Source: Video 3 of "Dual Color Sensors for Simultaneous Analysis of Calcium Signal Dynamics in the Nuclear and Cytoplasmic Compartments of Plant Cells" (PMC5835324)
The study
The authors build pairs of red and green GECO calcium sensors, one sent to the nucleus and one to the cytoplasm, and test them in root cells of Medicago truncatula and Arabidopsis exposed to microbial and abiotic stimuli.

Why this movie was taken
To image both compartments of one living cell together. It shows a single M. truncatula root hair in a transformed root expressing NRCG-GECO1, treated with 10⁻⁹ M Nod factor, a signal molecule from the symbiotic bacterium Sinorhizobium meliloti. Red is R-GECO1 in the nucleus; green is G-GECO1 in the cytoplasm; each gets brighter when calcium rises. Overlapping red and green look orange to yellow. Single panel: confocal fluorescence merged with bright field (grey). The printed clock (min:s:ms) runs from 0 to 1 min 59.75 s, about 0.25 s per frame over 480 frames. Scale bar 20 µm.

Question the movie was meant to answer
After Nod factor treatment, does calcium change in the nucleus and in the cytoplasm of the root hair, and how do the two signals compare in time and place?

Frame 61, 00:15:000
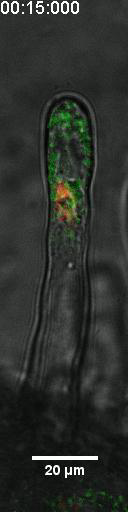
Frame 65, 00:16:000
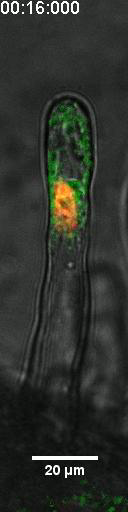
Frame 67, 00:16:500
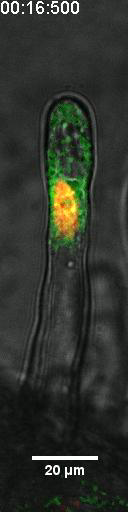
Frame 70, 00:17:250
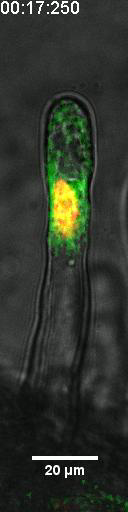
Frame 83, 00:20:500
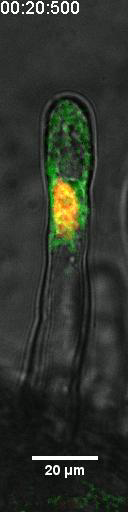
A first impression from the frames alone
The nucleus starts its two calcium spikes from different places. Seen: in spike 1, R-GECO1 is already raised in the tip-facing part at 15.0 s, then fills around the nucleolus and toward the base within about 1 s. In spike 2, the first gains lie around the nucleolus and toward the base, and all levels reach half-rise within about 0.2 s. Established: in other work, DMI1, CNGC15 and MCA8 sit at the nuclear envelope, so many sites could in principle begin release. Inference: the trigger site may move from cycle to cycle, as expected if whichever envelope patch recovers first sets off the rest, rather than a fixed pacemaker. Alternatives: the nucleus shifted or tilted between spikes, sensor thickness is uneven, or scan-line timing and chroma compression distort so small a delay. Only two spikes are available.

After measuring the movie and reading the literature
One nucleus, two calcium spikes, different starts
In one root-hair nucleus, the first of two filmed calcium spikes began at the end facing the hair tip and took about 0.7 to 0.8 seconds to reach the other end, while the second rose almost everywhere at once.

The claim rests on one nucleus and two spikes, 82 s apart, in a single optical plane. No other plane, raw channel or further fast spike was available, so whether the release site moves is untested. Movie S4 gave no support: its 16 part-risen frames in two hairs are no more lopsided than its 48 falling frames.

Nod factor makes root-hair nuclei spike with calcium. Averaging the whole nucleus, as the paper does, hides where a spike starts. In the first spike the red nuclear sensor brightens near the tip-facing end before the base-facing end. In zones matched for peak brightness, the tip zone has reached 62% of its rise when the base zone is at 10%. The lag is 0.81 s, and four of four zone pairs are tip first, by 0.54 to 0.81 s. The green cytoplasmic sensor around the nucleus runs the same way.

In the second spike that delay is absent. Base and middle lead by 0.03 to 0.18 s, beyond noise in 11 of 12 zone choices, but always by less than one frame; the green ring shows no direction. The loss of the delay is firm; the reversal is weak.

Several measurements go against a simple reading. A one-frame tip excursion of 4.6 sd precedes the second spike, so a fixed tip trigger is possible. Clipped dim regions fall early in spike 1, so part of the base delay is bias; a zone pair that falls together still lags 0.54 s. Peak saturation is common, and the lag shrinks at high thresholds. Scan skew is too small and has a fixed sign; no frames repeat and blocks refresh.

The two spikes therefore differ in how they spread through this slice. That the site itself moved is inference: in spike 2 it may lie outside the plane, or the nucleus may have turned, since its outline changed and it shifted 4 px. The steep late rise at the base in spike 1 hints at renewed release. The idea that the first patch to recover fires has no test here.

The supplement ties this movie to Figure 3B, and Figure 3A,D appears to show the uniform spike. Figures 2, 4, S6, S7 and S8 give no start site. A review credits earlier workers with a peripheral start; what is left as new is the direction, and its change between two spikes. Two key earlier papers were not read. The authors' 195 fast spikes from 50 nuclei could settle it.

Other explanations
1. Start above or below the plane in spike 2, so the slice lights up nearly at once (about 0.25). For: near-uniform rise, one plane. Against: nothing decisive.
2. Fixed site on a nucleus that rolled or tilted in the 82 s between spikes (about 0.2). For: outline goes from oval to wedge and the nucleus shifts 4 px. Against: in-plane tilt changes only 0.7 degree; depth tilt untested.
3. A fixed tip trigger that also fired before spike 2 (about 0.1). For: 4.6 sd tip excursion in frame 390. Against: one frame only, back within 2 sd in frames 391 and 392 while the base rises.
4. Dim base plus display clipping as the whole cause (about 0.05). For: early fall at the base in spike 1. Against: a zone pair with equal fall still lags 0.54 s; the dim base leads in spike 2.
5. Compression: below 0.05 for spike 1, about 0.15 for the sub-frame reversal in spike 2.
6. Scan skew (below 0.02): at most about 0.03 s over the nucleus, same sign in both spikes.

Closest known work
Nearest opened: PMC6539980 (review, passages read). It says Sieberer et al. 2009 saw uneven intranuclear calcium and suggested that each spike starts at the nuclear periphery, with possible intranuclear release sites; it also mentions hotspots along the border. Same: a local, peripheral start. Left as new: a measured direction across the nucleus in one spike, and its absence in the other spike of the same nucleus. The review warns of edge artefacts.
PMC5835324 (source, opened): same movie; nucleus-first timing, no start site within the nucleus.
PMC4957432 (opened): fire-diffuse-fire model of release waves on the nuclear envelope; theory, no measured start site in the passages read.
PMC6814746 (opened): Arabidopsis root release occurs first in the nucleus, then in the cytosol.
PMC11839481 (opened): CNGC15/DMI1 mechanism; no spatial start in the passage found.
Not read: Capoen 2011 (PMC3161518, unavailable) and Sieberer 2009 (not found). These are the main gaps. Calcium waves with changing start sites are established knowledge in animal cells, from memory; two searches gave no direct match.

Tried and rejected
Whole-mask thresholds with unmatched brightness, replaced by matched zones. Fall-phase control: exposed a real dim-edge bias in spike 1. Other zone positions and nuclear shifts: spike 1 stays tip first 4 of 4; spike 2 reversal holds beyond noise in 11 of 12. Movie S4: 16 rise frames not distinct from 48 fall frames. Third nucleus at the bottom edge: cut off by the frame, only side-to-side bands measurable. Green ring in spike 2: no significant direction.

